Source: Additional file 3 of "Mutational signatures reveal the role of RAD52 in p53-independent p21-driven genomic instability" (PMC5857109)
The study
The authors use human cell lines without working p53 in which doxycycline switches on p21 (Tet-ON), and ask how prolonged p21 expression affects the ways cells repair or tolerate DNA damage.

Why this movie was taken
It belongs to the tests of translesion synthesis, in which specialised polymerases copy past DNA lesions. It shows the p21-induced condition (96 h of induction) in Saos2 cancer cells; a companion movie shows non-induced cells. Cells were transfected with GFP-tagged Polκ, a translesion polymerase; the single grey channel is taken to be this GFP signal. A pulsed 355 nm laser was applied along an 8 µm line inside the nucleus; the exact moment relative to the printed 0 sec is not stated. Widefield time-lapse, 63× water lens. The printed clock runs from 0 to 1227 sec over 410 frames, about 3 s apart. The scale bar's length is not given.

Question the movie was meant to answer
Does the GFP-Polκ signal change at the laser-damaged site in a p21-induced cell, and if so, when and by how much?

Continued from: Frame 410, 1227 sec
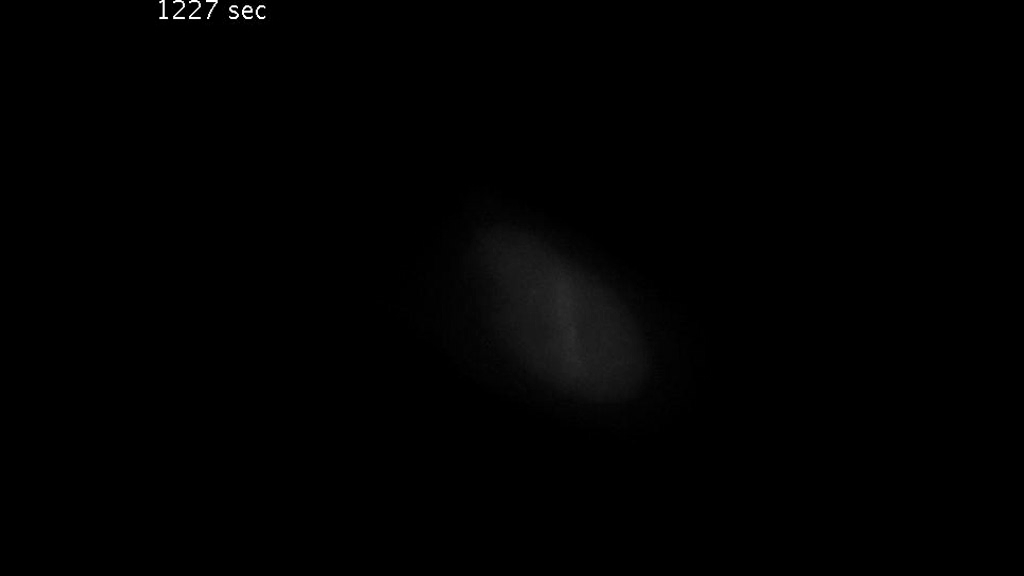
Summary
Polκ, a translesion polymerase, moves through the nucleoplasm as a mobile pool and collects on damaged chromatin, probably through factors such as PCNA, which are not visible here. Until 12 sec this p21-induced Saos2 cell shows diffuse Polκ and a few older foci. By 15 sec the laser has fired, bleaching a band across the nucleus to about a fifth of its signal. By 18 sec mobile Polκ has refilled it, the whole nucleus has settled near half its earlier signal, and a thin line of enriched Polκ crosses it. The line is a clear band by 42 sec and peaks near 80–90 sec. It then loses part of its enrichment, mostly by about 200 sec and slowly until about 500 sec, when bleaching alone would have left the ratio unchanged; partial net release is likely. From then to 1227 sec band and nucleoplasm fade in proportion, as expected from bleaching of an exchanging pool. The older foci fade unevenly; one stays compact and traceable to the end. The nucleus turns and changes outline slightly, so loss of focus may contribute for others. Polκ therefore loads within about a minute and most of the enrichment lasts about 20 minutes, which shows binding but not lesion bypass.

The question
Yes, GFP-Polκ accumulates at the damaged site in this cell: none is visible at 12 sec, bleaching marks the laser at 15 sec, and a line appears at 18 sec. Relative to the flanking nucleoplasm, with the nucleus's own curved profile removed, the band is about 17% brighter at 18 sec, 36% at 42 sec, 38% at the peak near 80–90 sec (about 70 s after damage), 32% at 156 sec, 29% at 429 sec and 27–28% from about 500 sec to the end. These ratios largely cancel bleaching but depend on an unknown display offset and on out-of-focus light, so their course is firmer than their exact size. p21, if induced as intended, does not completely block recruitment. The companion non-induced Saos2 cell (Additional file 2) also forms a line within one frame of its bleach, peaks within about a minute at roughly 70% and still holds about 40% at 15 minutes. Fast loading, partial release and long retention therefore do not require p21 induction, and this pair gives no sign that p21 raises recruitment. One cell per condition, with different brightness and display, cannot show that it lowers it; many cells are needed. In other work, stabilised p21 impeded Polκ focus formation after UV through its PCNA-binding motif (PMC3737556).

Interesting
1. Polκ begins to accumulate within about 3–6 s of the laser, reaches nearly half its peak enrichment at once, then keeps rising for tens of seconds. An early docking step may precede PCNA-dependent loading. The timing is fairly certain, the two steps speculative. Polκ lacking its PCNA- or ubiquitin-binding motifs, RAD18 loss and PARP inhibition would test this.

2. The focus lying on the track vanishes at 15 sec and returns by 18 sec, but only to about a third of its earlier contrast, with little further gain. Part of the Polκ in older foci may therefore exchange with the pool within seconds while the rest stays bound. Confidence is moderate, because this rests on one focus and the new track overlaps it. Spot bleaching of undamaged foci, with PCNA and γH2AX labelling, would test exchange and identity.

3. A round body at the envelope indentation looks ring-like at 18 sec and later merges with the band's end. It could be an envelope infolding, a nucleolus or a PML body with Polκ at its surface. Its presence is certain, its identity a guess. Lamin, fibrillarin and PML labelling with confocal stacks would distinguish these.

